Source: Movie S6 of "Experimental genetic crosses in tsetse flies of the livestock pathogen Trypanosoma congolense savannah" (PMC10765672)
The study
The authors made red (RFP) and green (GFP) fluorescent lines of three strains of the single-celled parasite Trypanosoma congolense savannah. They fed them in red/green pairs to tsetse flies (Glossina pallidipes), dissected the flies 14–40 days later and examined live trypanosomes from different fly organs to test whether the strains mate.

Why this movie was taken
It shows a group of live trypanosomes released from dissected proboscides (mouthparts) of flies infected with strain Gam2 RFP and strain 1/148 GFP, 37–39 days after infection. Green reports GFP and red reports RFP; a cell containing both would look yellow where the two channels are merged. Imaging was by widefield fluorescence microscopy. The file opens with a title card; the last usable frame shows a green fluorescence view on a black background. Which other views appear in between, and in what order, is not stated. Frame interval and scale are not given.

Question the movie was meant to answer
Which fluorescent proteins do the individual cells in the group carry, and what are the cells' shapes, arrangement and movement?

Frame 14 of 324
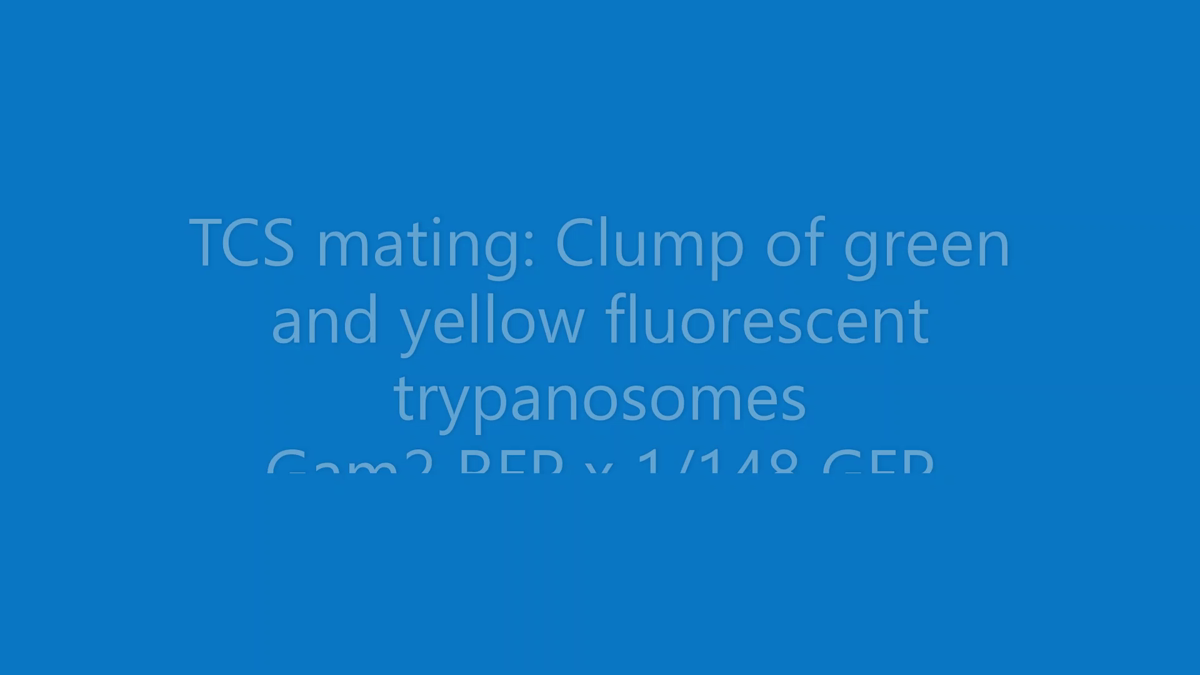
The system is *Trypanosoma congolense* savannah late in its tsetse cycle, in parasites that have reached the fly's mouthparts. Each cell is driven by a single flagellum, attached along much of the body, whose beating bends and propels it. From other work, the parasites multiply in the midgut and migrate forward to the proboscis, where epimastigotes anchor by their flagella, often in clusters, and give rise to infective metacyclics. Clumping alone is therefore normal and not evidence of mating.

The cross tests for sex by marking Gam2 with RFP and 1/148 with GFP. A cell carrying both proteins would suggest that the two strains had fused or exchanged contents; in *T. brucei*, meiosis produces haploid gametes that fuse. GFP alone is less informative, since such a cell could be parental 1/148 or, if the transgene is heterozygous, a hybrid that inherited only GFP. Overlapping cells, or movement between channel exposures, could mimic double labelling.

No trypanosome is visible yet. The title card announces a clump of GFP-only and apparently double-labelled cells from this cross, which is the authors' interpretation; the cells' markers, shapes, attachments and flagellar beating remain to be seen.

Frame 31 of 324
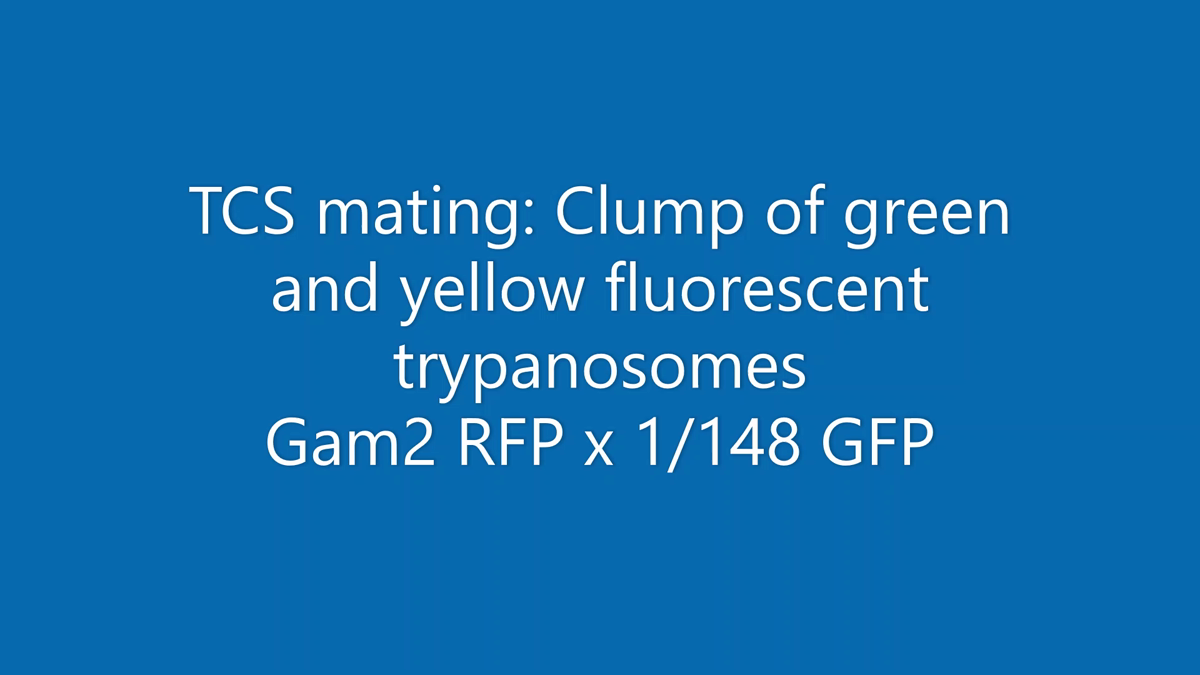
The trypanosomes have still not appeared, so this interval shows nothing new about their markers, shape or movement. The completed title only confirms the cross, Gam2 RFP with 1/148 GFP.

The title names GFP-only and double-labelled cells but no RFP-only ones. If the cells bear that out, any RFP in this clump would sit in cells that also carry GFP, although the Gam2 parent could still be elsewhere in the fly.

Double-labelled cells would not have to be caught in the act of mating. By 37–39 days after infection, a hybrid formed earlier could have divided many times, passing both transgenes to its daughters. Cells in the middle of fusing should instead show a physical junction, such as joined bodies or two flagella on one cell, although a dividing cell also carries two flagella.

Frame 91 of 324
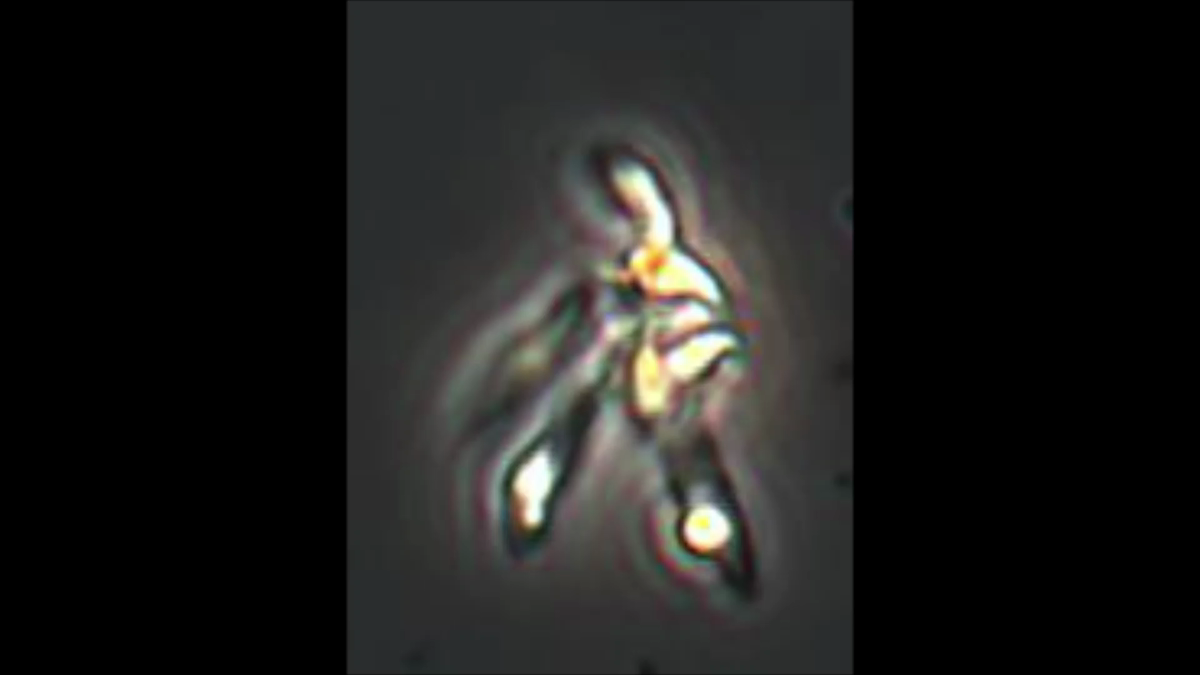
The trypanosomes now appear as a small cluster of perhaps five to seven elongated cells, held together at a crowded centre. Several bodies converge there by their narrow ends and splay their broader ends outward. That arrangement fits cells joined by their flagellar ends, as proboscis epimastigotes are known to be, with the posterior ends free. The flagella are not resolved, however, so simple tangling during dissection remains possible.

One cell bends sharply away from the centre, as a flexible, flagellum-driven body can, and another is blurred, either beating or out of focus. One outward-pointing cell carries a rounded bright inclusion near its free end, probably a vacuole or a swollen, thick region. This could reflect stress after release from the fly.

The contrast here looks like phase contrast, so the warm tints over thick regions do not report GFP or RFP. The overlapping bodies in the centre show contact, but not fusion.

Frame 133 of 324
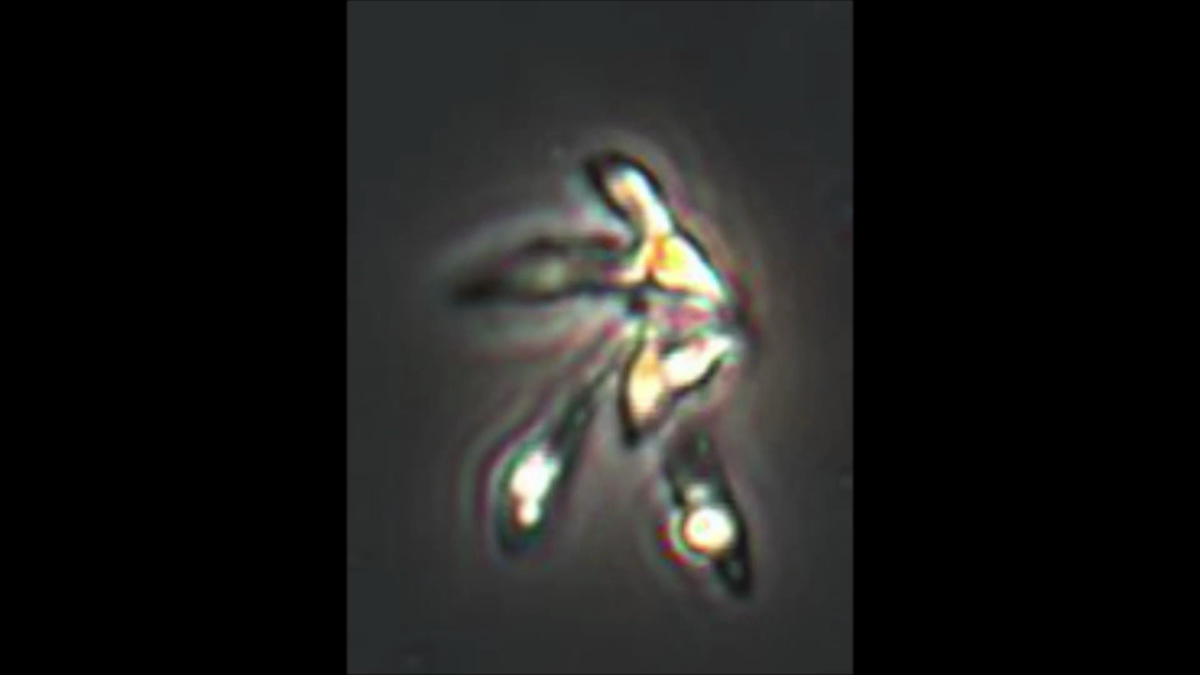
One trypanosome is alive and still tethered. It first swings in from its out-of-focus position to lie sharply beside a neighbour and stays nearly still there. It then tips out of focus and reappears at full length, its free end turned roughly 45–50° away from that neighbour. Passive drift should have carried the whole cluster, so this was probably a burst of flagellar beating. Its inner end shifts a little but remains at the cluster's edge, so the beat turns the body about its attachment instead of propelling it away. Because the cell fades from focus partway, at least part of the swing goes up or down out of the viewing plane.

That pivoting strengthens the case for attachment at the flagellar end, though entangled flagella could behave the same way. The central bodies shift only slightly, but the pale strip bridging two of them dims as the cell swings, so part of that crowding was probably overlap or an out-of-focus part, not fused cells. The two cells on the far side barely change position, and the rounded inclusion persists in one of them, so it is a lasting feature of that cell. Nothing here yet reports GFP or RFP.

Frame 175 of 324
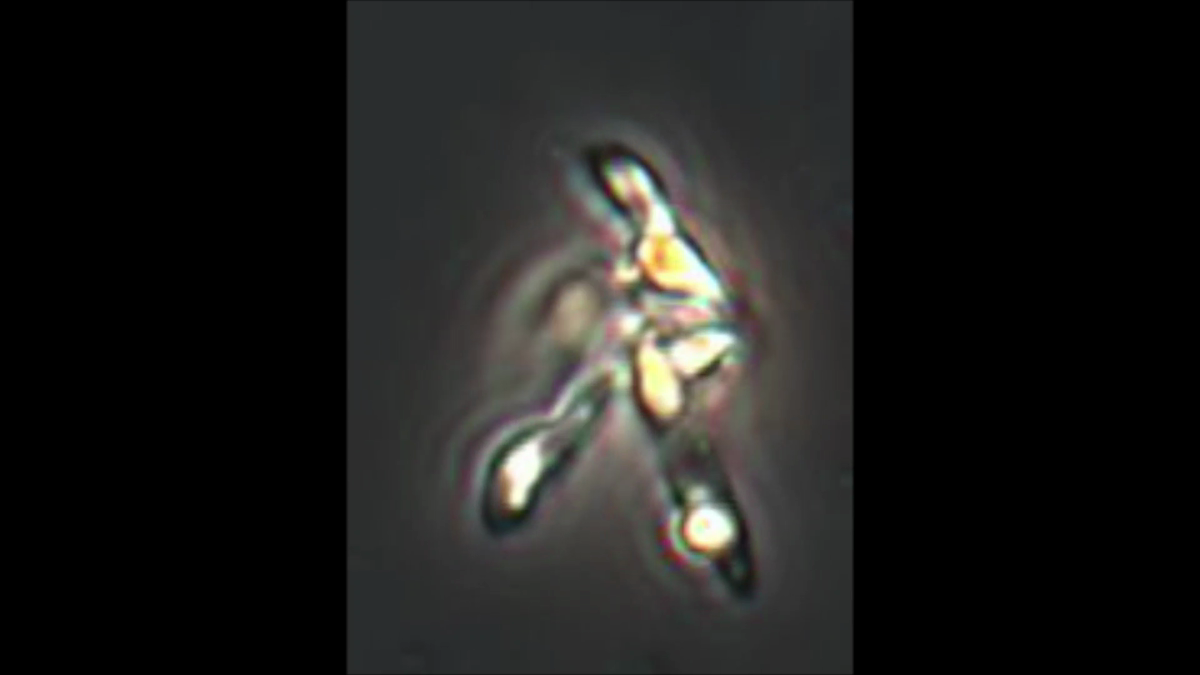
The tethered trypanosome keeps beating, and its body now pivots in three dimensions about its attached narrow end. It shortens to a rounded, end-on profile against the centre, reappears full length beside its neighbour, then tips out of focus again. Its length returns, so this is tilting toward or away from the viewer, not contraction. Returning to the same base after each excursion argues for a firm hold there, whether by flagellar adhesion or entanglement.

The neighbour, nearly still before, is also alive: late in the interval its narrow part kinks into a wave and its broad end shifts outward. That is probably a flagellar bend travelling along the attached body, though a push from the swinging cell could contribute. The inclusion-bearing cell and most of the central group hardly move.

The swinging cell looks warm-tinted end-on but grey side-on, supporting an optical origin for that tint. The cells' GFP and RFP content remains unknown.

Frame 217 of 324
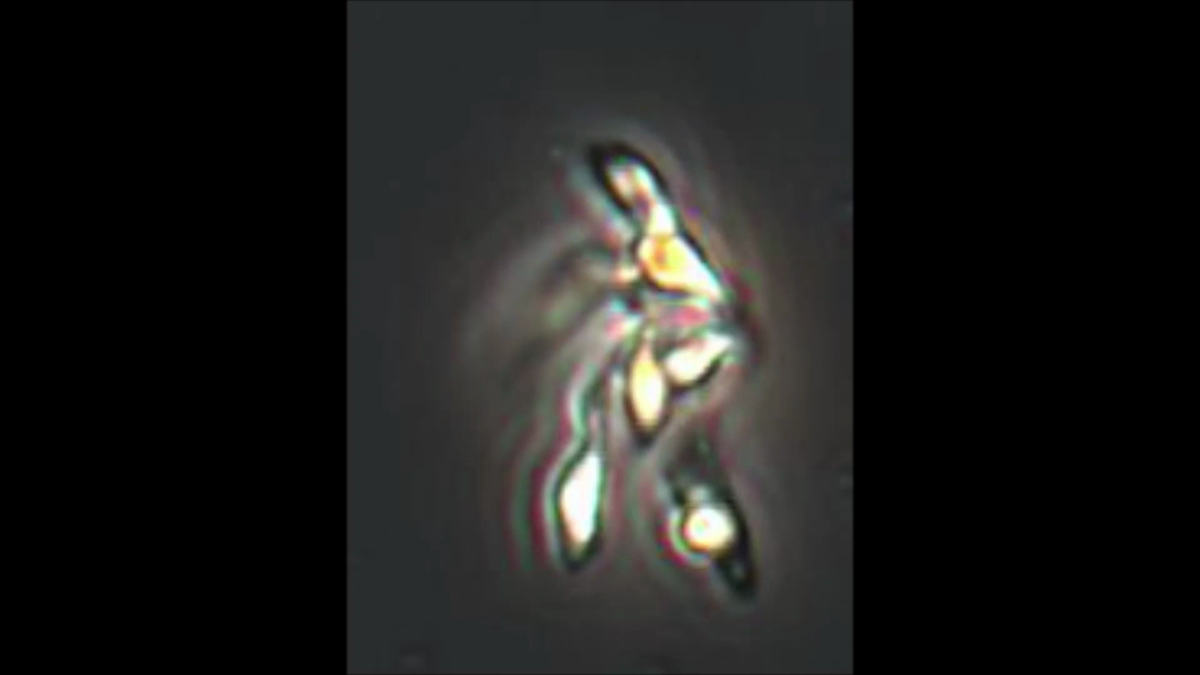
The neighbouring trypanosome now bends strongly under its own power. Its narrow part deepens into an S-shaped wave, and its broad end sweeps roughly 30° toward the inclusion-bearing cell, mostly in the second half of the interval. During much of that sweep, the first swinging cell is tilted end-on beside the centre, so the push I suggested earlier is less likely. The neighbour's own flagellum is probably bending the body it is attached to. Its broad end also looks slimmer and more pointed, perhaps because the body is rolling about its long axis.

The swinging cell repeats its cycle of lengthening, turning end-on and blurring without escaping, so its tether withstands repeated beating. A small central cell also turns slightly, either by its own effort or pulled by its neighbours. The uppermost and inclusion-bearing cells stay still, so activity differs within the cluster; whether they are weakened or simply held cannot be told. None of these movements shows fusion, and GFP and RFP remain unreported.

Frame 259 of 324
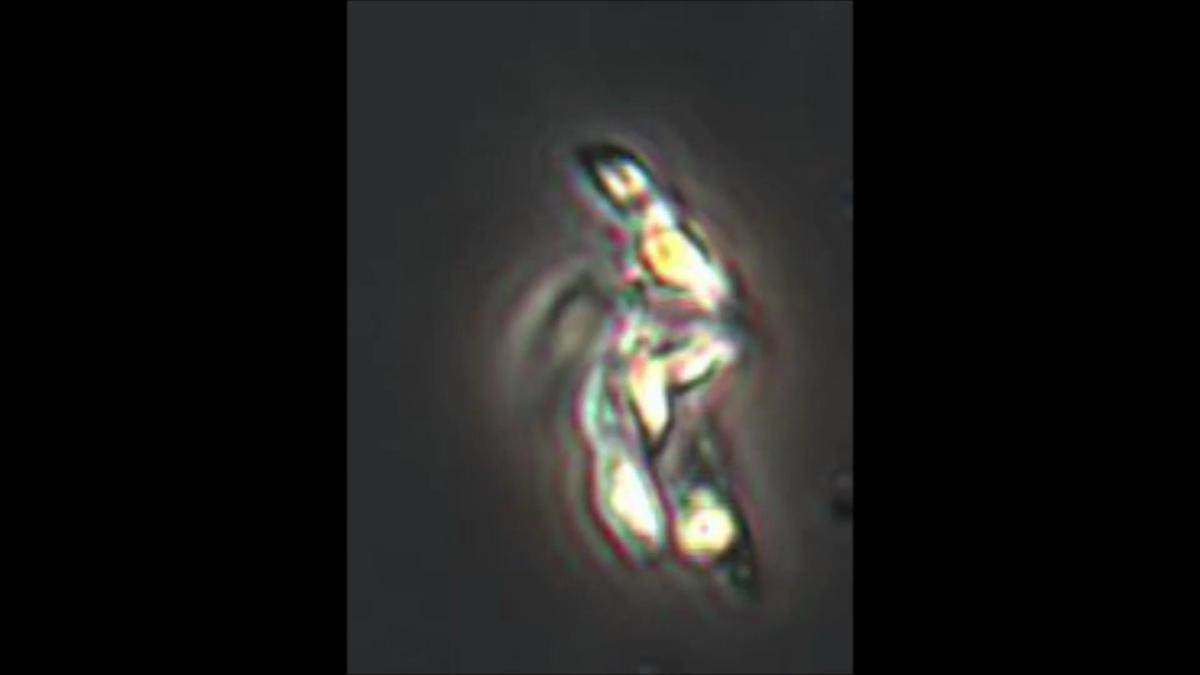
The cluster is tightening through movement of its tethered cells, without any sign of fusion. The neighbouring trypanosome continues its sweep in small, steady steps until its broad end lies alongside the inclusion-bearing cell. Its S-wave eases into a gentler curve as it arrives, probably because the flagellar bend has travelled on or relaxed. The inclusion-bearing cell does not move to meet it, so this is one cell swinging on its tether, and nothing shows mutual attraction.

The small central cell gives a useful caution about mating. It tilts against the cell beside it until the two look like one V-shaped body, then a dark boundary reappears between them by the end. They therefore overlapped or touched only briefly. Flagellar beating probably caused the tilt, although tugging through shared attachments could too.

The first swinging cell keeps tipping end-on and back, still held. Changing overlap like this could also mimic double labelling, and GFP and RFP are still not reported.

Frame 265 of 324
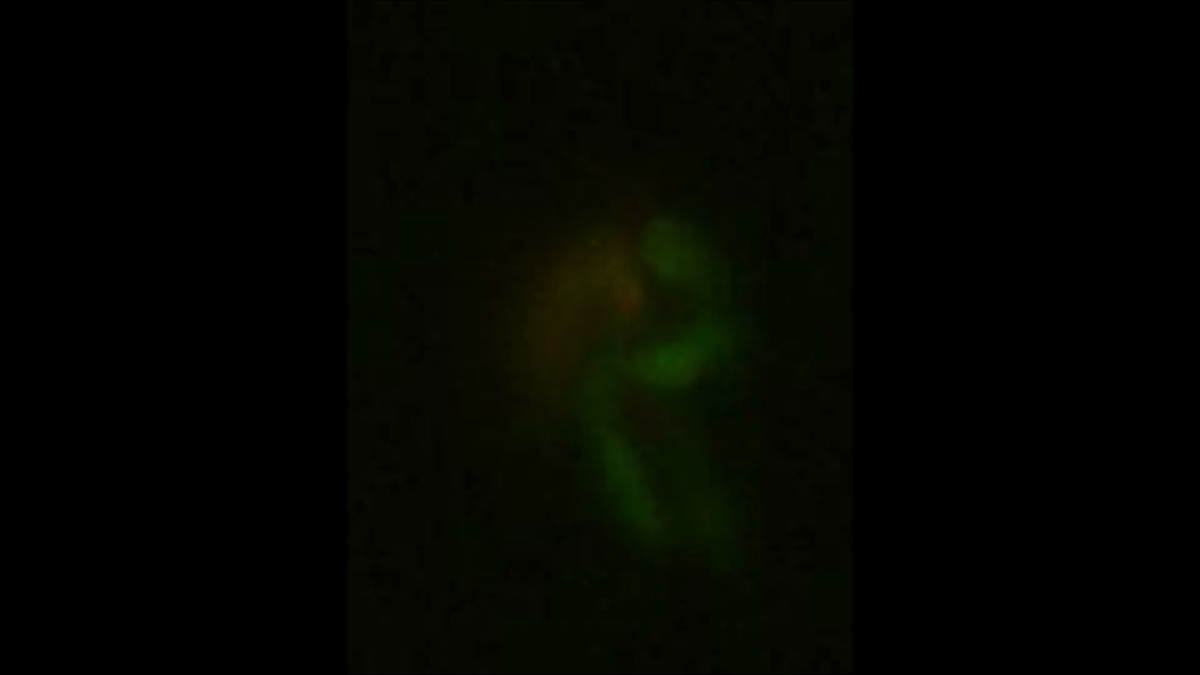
The cluster's fluorescent proteins are now visible, and its cells differ in what they carry. The swinging cell appears to contain RFP as well as GFP, since a mixed, RFP-rich haze fills the place where its blurred body lay, strongest near its tethered base. The neighbour, the transverse central cell and the body above it show GFP with no obvious RFP, and the inclusion-bearing cell shows it weakly. That upper body looked warm-tinted earlier, which confirms the tint was optical.

The small central cell that seemed to merge with the transverse one lies in a GFP-poor gap with a trace of RFP. Freely mixed cytoplasm should have shared GFP, so this favours contact, not fusion. The uppermost body has no clear signal.

Relative to GFP, the swinging cell's RFP signal is about four times that of its GFP-only neighbours, too much for the slight spillover seen in them. If the double signal is real, it is probably a hybrid, although blur from beating could still mix signals from overlapping bodies. GFP-only cells could be 1/148 or hybrid offspring. The whole view is dim, so brightness cannot be read as expression level.

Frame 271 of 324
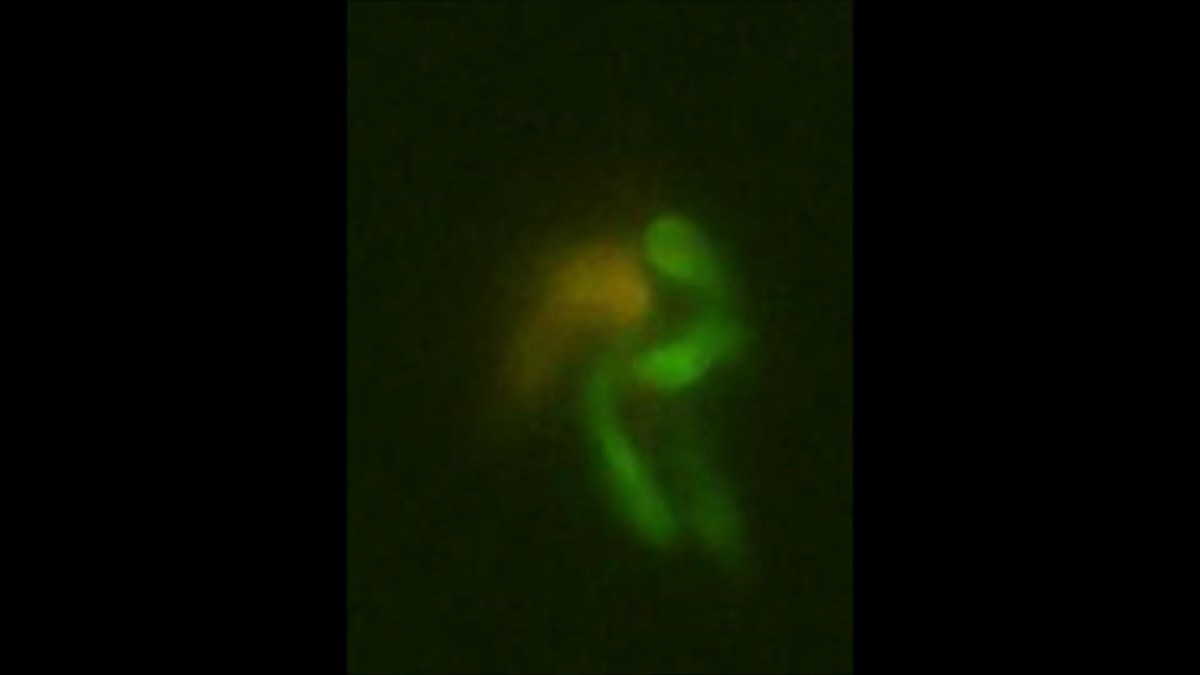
The markers now separate more clearly. One trypanosome carries substantial RFP together with GFP, while its companions carry GFP with little or no RFP. The mixed signal fills a curved body from its thick inner end to its fading outer end, where the swinging cell lay, in nearly the same RFP-to-GFP balance as before. Both proteins sharing one outline favours a double-labelled cell over two crossing cells, and its sharp border with the GFP-bright upper body argues against shared cytoplasm there. A hybrid, perhaps formed generations earlier, is the likeliest explanation, though blur and channel overlap still limit certainty.

The upper and transverse bodies run together at their outer ends as a continuous GFP-positive C. They may be touching cells, a dividing pair or one bent cell, so counting them separately is uncertain. The inclusion-bearing cell is now clearly GFP-positive, though dim and out of focus.

No new bending is evident. Both proteins brighten by the same factor, about 2.4, in every cell at once, which fits a brighter exposure and not GFP or RFP synthesis.

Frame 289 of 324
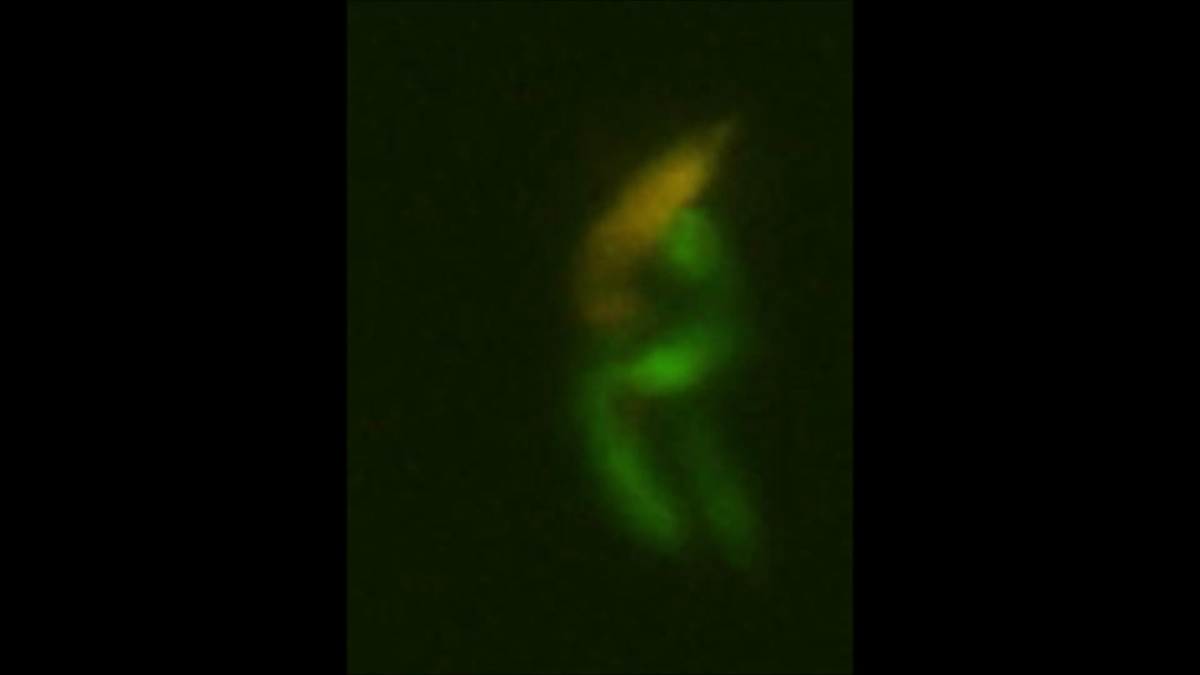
The double-labelled trypanosome has swung across the group, carrying both proteins with it. RFP and GFP disappear together from the curved, blurred body beside the cluster and reappear in a sharper one that slants past the GFP-bright upper cell to a tapered tip. Two chance-overlapping cells would probably have separated during such a move, and the two signals still share one outline afterwards, so this strengthens the case for one cell holding both proteins, probably a hybrid. The shift is complete from one exposure to the next and the cell then only settles slightly; it fits flagellar beating on a tether, but the path between exposures is not shown.

A dim, redder patch remains at its inner end, either a curled part of this cell or a separate RFP-rich body. The upper cell still looks GFP-only beside the overlap, so there is no sign of RFP passing into it. The GFP-only neighbour now bows more and its narrow end meets the transverse cell, which shows contact, not fusion. The swung cell now crosses the place where the uppermost body lay, so signal there can no longer be assigned to that body.

